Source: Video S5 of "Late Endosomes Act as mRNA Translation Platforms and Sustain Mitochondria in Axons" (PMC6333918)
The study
The authors culture eye primordia from Xenopus laevis embryos and image retinal ganglion cell axons live, to study how RNAs, endosomes and local protein synthesis relate to each other in axons.

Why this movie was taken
It is a live nascent-polypeptide (SunTag) experiment on Lamin B2. Embryos were injected with RNAs for scFv-sfGFP and RFP-Rab7a; Cy5-labelled SunTag-lmnb2 mRNA was then electroporated into the eye. No drug treatment is indicated for this movie. Green: scFv-sfGFP, an antibody fragment that binds the 24 SunTag epitopes at the N-terminus of Lamin B2; a bright spot reports tagged protein, and unbound probe also fluoresces. Blue: the Cy5 mRNA. Red: RFP-Rab7a, a late endosome marker. After a title card, four panels show the same field: green (top left), blue (top right), red (bottom left), merged (bottom right). White arrowheads mark a position chosen by the authors. Spinning disk, 100x; the methods give 1 min of continuous imaging; the clock is printed in seconds and reads 10.98 s in the last usable frame. The frame interval is not stated. Scale bar 1 µm.

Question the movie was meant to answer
How are the three signals positioned relative to one another in the axon, and does this change over time?

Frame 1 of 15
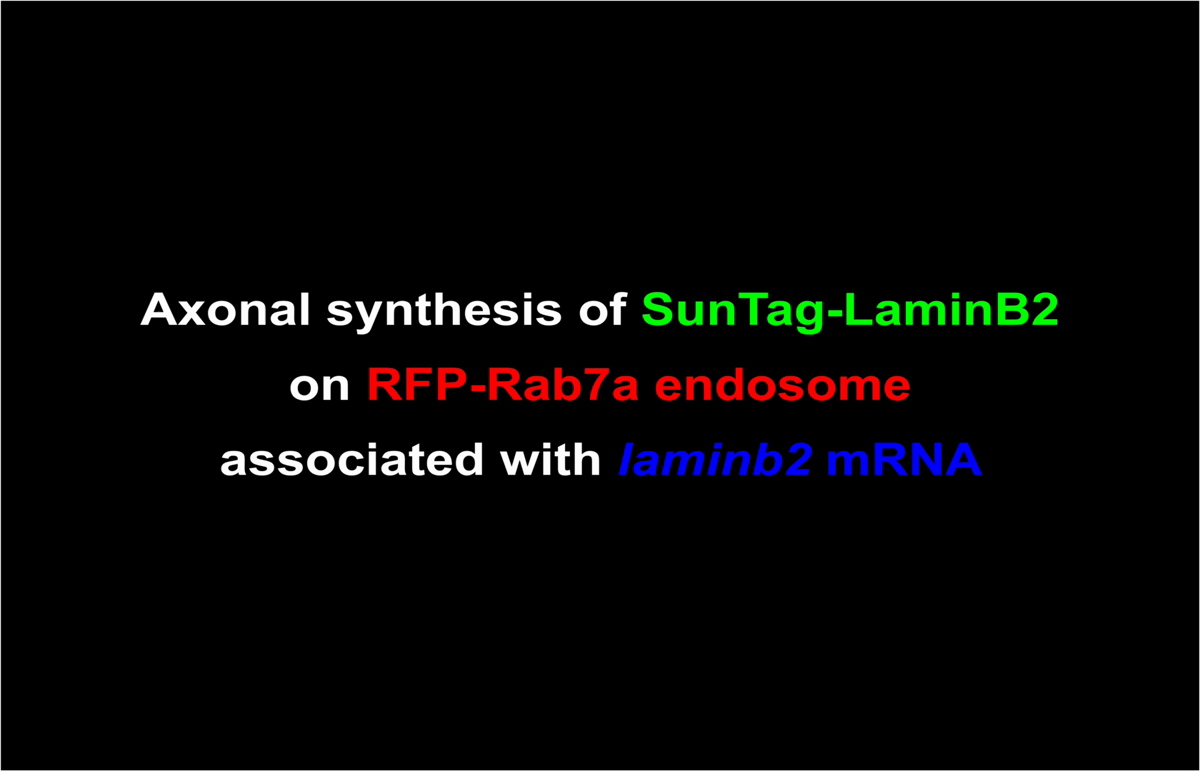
A retinal ganglion cell axon runs far from its cell body, so it keeps its own supply of mRNAs, ribosomes and organelles, and can make proteins where they are needed. Lamin B2 is best known as a nuclear lamina protein, but earlier work in Xenopus axons showed that it is also made locally, where it supports mitochondria and axon survival. Late endosomes, marked here by RFP-Rab7a, travel along microtubules, and the experiment asks whether they also carry lmnb2 mRNA and serve as sites for its translation.

The Cy5 label reports where the mRNA is, whether or not it is being translated. Because the SunTag epitopes sit at the N-terminus, they leave the ribosome first, and scFv-sfGFP can bind them while the rest of Lamin B2 is still being made. A spot could therefore be a nascent chain, but also finished tagged protein or clustered probe; its position with the mRNA strengthens the first reading without proving it.

No axon is visible yet: this frame is a title card giving the authors' conclusion, synthesis on an mRNA-associated endosome. The state of the axon is still unknown, and the coming frames must show whether the three signals stay together or move together.

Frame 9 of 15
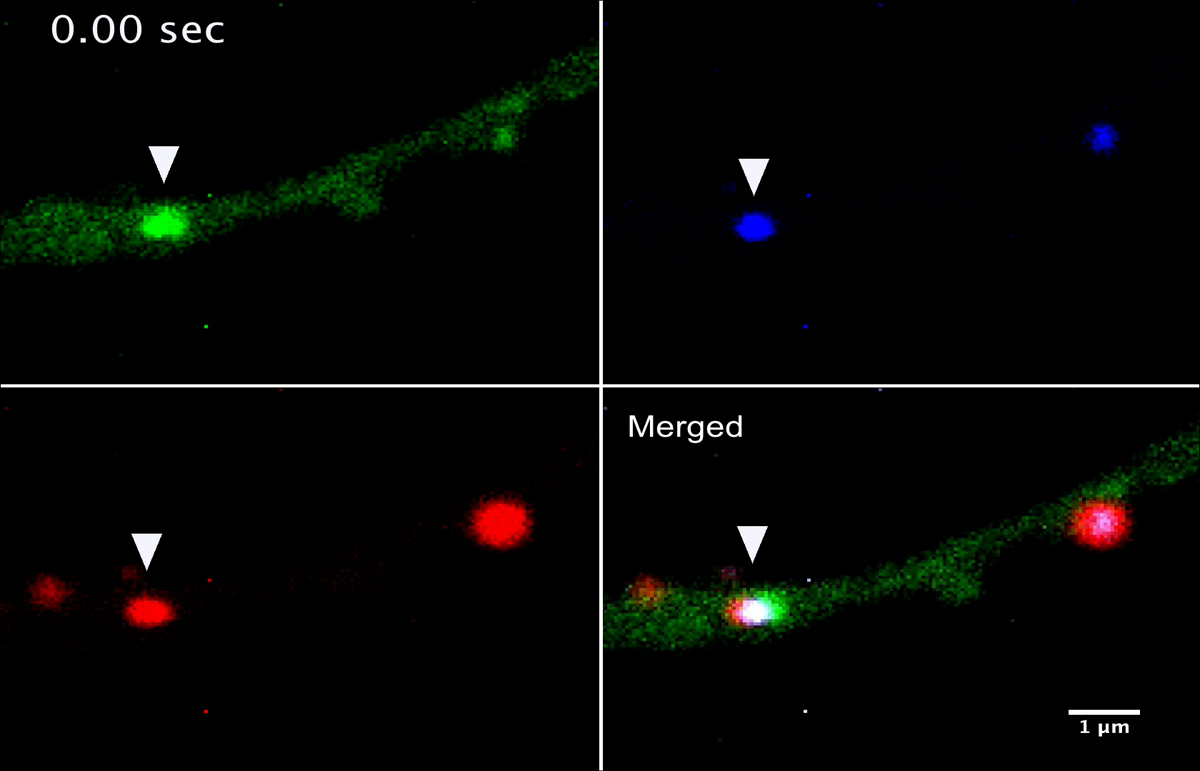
The axon holds lmnb2 mRNA, tagged protein and a late endosome together at one site. At the arrowhead, a compact scFv-sfGFP spot stands well above the diffuse probe filling the axon and overlaps both a Cy5 mRNA spot and a Rab7a endosome. Its centre lies about 0.2 µm from the endosome's, with the mRNA between but nearer the endosome. Nascent chains on an mRNA tethered to the endosome surface could give this layout, but so could movement between channel exposures.

The other endosomes differ. A larger one farther along the axon carries mRNA but only a weak scFv-sfGFP spot, so its mRNA is perhaps translated little or not at all. Its strong Rab7a signal also argues against simple bleed-through explaining the arrowhead spot. A dimmer endosome shows no clear mRNA, so carriage is selective or occasional. One time point cannot separate attachment from chance overlap; shared movement would.

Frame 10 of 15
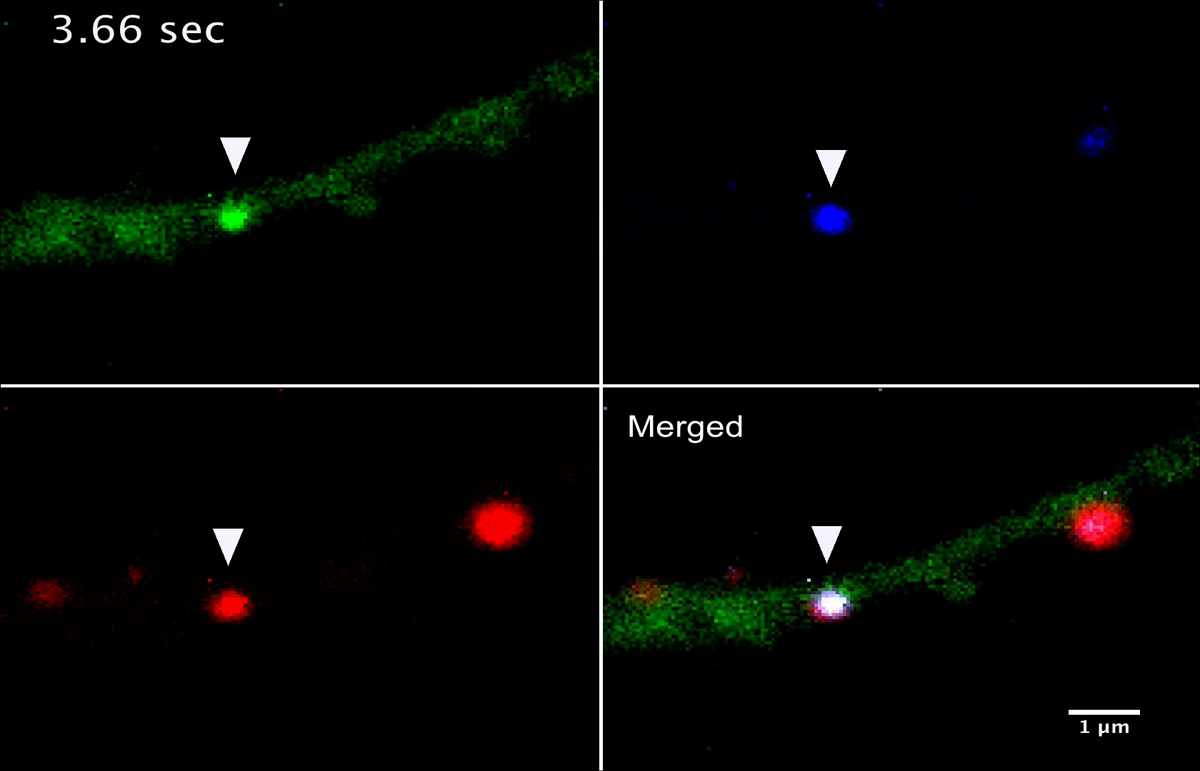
The late endosome has moved about 1.1 µm along the axon in 3.66 s, and the lmnb2 mRNA and scFv-sfGFP spot have gone with it into the thinner stretch toward the larger endosome. The larger and dim endosomes stayed almost in place, so stage drift or sliding of the whole axon cannot explain the move. Shared displacement makes chance overlap unlikely and favours a physical link. The average, about 0.3 µm/s, fits microtubule motor transport, perhaps with pauses; the axon's polarity is not shown, so the motor's direction is unknown.

The three centres now lie within about 0.1 µm. The earlier gap, with tagged protein leading in the direction of travel, may therefore have come from movement between exposures, or from the complex turning; it was not a fixed layout. The scFv-sfGFP spot looks smaller but persists, consistent with nascent chains or finished protein held there. The larger endosome's mRNA signal is weaker, through mRNA loss, bleaching or focus.

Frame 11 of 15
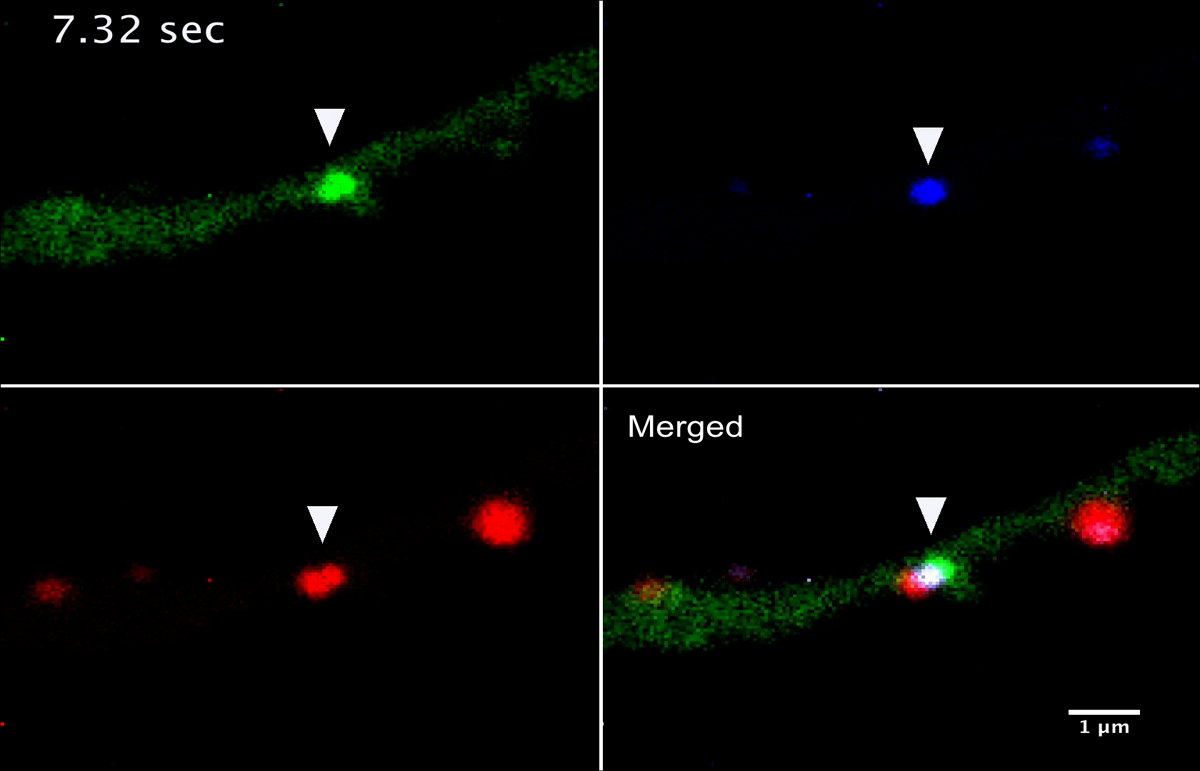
The late endosome keeps travelling toward the larger endosome and still takes lmnb2 mRNA and the scFv-sfGFP spot with it, which strengthens the case for a physical link. All three advance 1.3-1.5 µm in 3.66 s, about 0.4 µm/s and slightly faster than before, while the other endosomes barely move. This fits continued motor transport.

The earlier layout has returned: tagged protein leads, Rab7a trails by about 0.25 µm and the mRNA lies about midway. Motion between channel exposures could produce this, if the complex had briefly slowed when the centres coincided; a flexible tether could too. The Rab7a signal now has two lobes about 0.3 µm apart along the path, so the endosome may have stretched or moved during exposure, or two endosomes may lie together.

The scFv-sfGFP spot is larger again, but focus or motion could explain that without new synthesis. A small, dim endosome behind carries faint mRNA without a distinct scFv-sfGFP spot, so mRNA carriage need not bring detectable tagged protein.

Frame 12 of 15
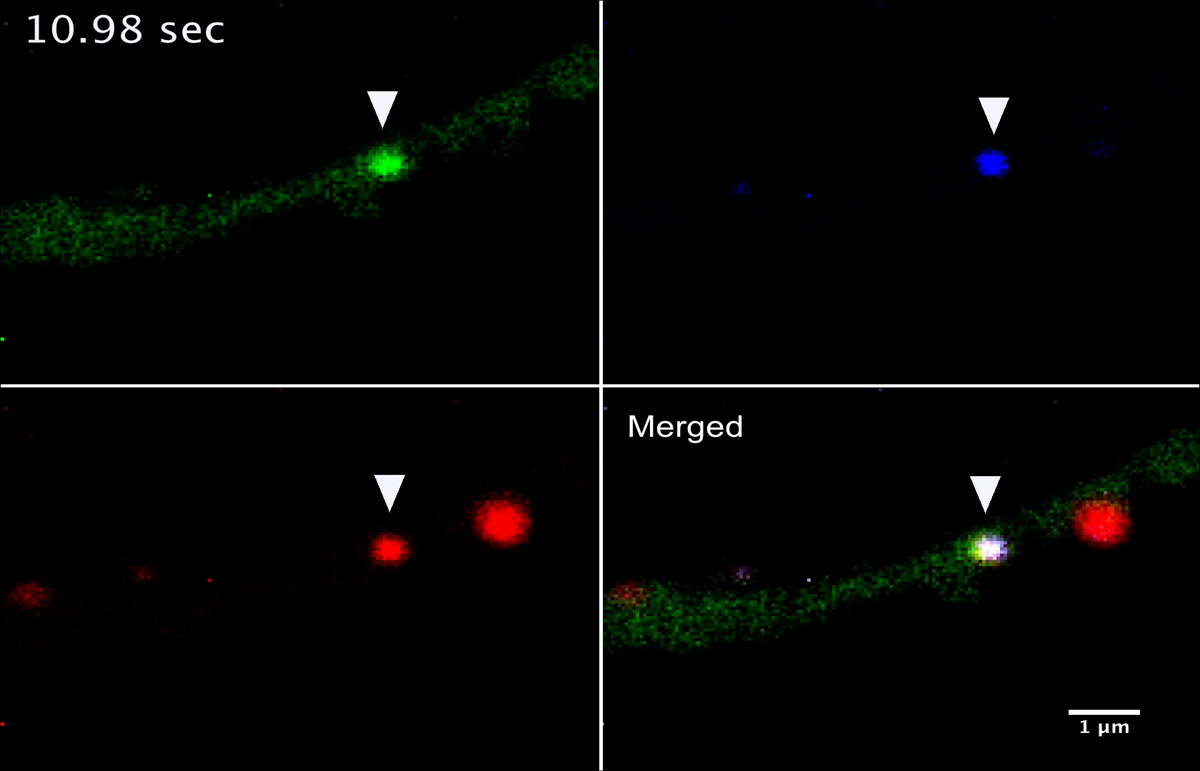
The late endosome has now carried lmnb2 mRNA and the scFv-sfGFP spot through a third interval, more slowly than in the second: the signals advance about 0.8-1.1 µm in 3.66 s, or 0.2-0.3 µm/s. It is still about 1.6 µm, centre to centre, from the larger endosome. The dim rear endosome shifts about 0.3 µm the opposite way, so the organelles move independently.

The three centres coincide again within about 0.1 µm, and Rab7a forms one round spot. Rab7a, which trailed, advanced furthest, while tagged protein, which led, advanced least. This favours movement during and between exposures as the cause of the earlier gap and two lobes, with the endosome probably slowed or paused now; rotation or a flexible tether remains possible.

The larger endosome's mRNA is much fainter while the faint mRNA on the small rear endosome is not, so uniform bleaching alone is unlikely; focus or mRNA loss could contribute. In other cells, ribosomes add about 2-6 amino acids per second (PMC13090027), so nascent chains this long should persist for minutes. The lasting spot fits translation, but retained finished protein would look the same.

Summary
A retinal ganglion cell axon can supply distant regions by moving mRNAs and making proteins locally. Here, one Rab7a late endosome travels with lmnb2 mRNA and SunTag-Lamin B2 signal. At 0 s all three overlap, with the tagged protein about 0.2 µm ahead of the endosome. They advance together by about 1.1 µm by 3.66 s, another 1.3-1.5 µm by 7.32 s and 0.8-1.1 µm by 10.98 s. The total is 3.2-3.5 µm at about 0.3 µm/s, consistent with microtubule motor transport, though the motor, microtubules and axon polarity are not shown.

The journey does not end there. In three further, dimmer frames (14.64-21.96 s), the complex moves on and comes to lie against the larger endosome, which itself shifts slightly; no fusion is seen.

The other endosomes move much less up to 10.98 s, so the axon is not simply sliding. The larger one begins with mRNA and a weak scFv-sfGFP spot, and both fade. The travelling endosome keeps detectable mRNA and scFv-sfGFP spots throughout. Translation during transport would explain this, but so would carriage of finished, tagged protein with the mRNA.

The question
The movie answers the positional question well for one complex: mRNA, tagged protein and Rab7a endosome travel together over several micrometres. Their centres coincide within about 0.1 µm at 3.66 and 10.98 s, but tagged protein leads Rab7a by 0.2-0.3 µm at 0 and 7.32 s, with mRNA between. At 14.64 s Rab7a is still near its previous position while tagged protein is almost 0.8 µm ahead, with a smeared mRNA signal between; by 21.96 s the three lie within about 0.15 µm again. Gaps that open along the path and then close fit channels exposed one after another, probably Rab7a first and scFv-sfGFP last, during stop-and-go movement. A changing internal layout is unproven.

The movie only partly supports synthesis on the endosome: nothing shown separates nascent chains from finished protein. Without a puromycin control or tracking of more endosomes, neither translation nor its frequency is established.

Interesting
1. Both mRNA-rich endosomes lose mRNA signal faster than Rab7a. The larger one's mRNA falls by about 85% in 10.98 s while its Rab7a falls by about 20%; the travelling one's drops sharply between 10.98 and 14.64 s. mRNA may be leaving, but confidence is low: Cy5 bleaching, motion smear, a focus shift and a display that hides dim signal could all contribute. Simultaneous multi-channel z-stacks with bleaching controls would test this.

2. The small endosome with faint mRNA lies at or just outside the edge of the probe-filled axon, and the larger endosome also sits to one side. A faint scFv-sfGFP haze surrounds the small one, so a thin side bulge is plausible, though a neighbouring axon with little probe is possible. Either way, a missing scFv-sfGFP spot need not mean silent mRNA. A membrane marker and single-axon labelling would resolve it.

3. The travelling endosome shows two Rab7a lobes about 0.3 µm apart at 7.32 s and one round spot at 10.98 s. It could have stretched, or two endosomes could have lain together, but motion during exposure is the simplest explanation, because the lobes lie along the path and appear when the channels are also offset. Confidence in a real shape change is low; faster imaging with shorter exposures and a second membrane label would test it.

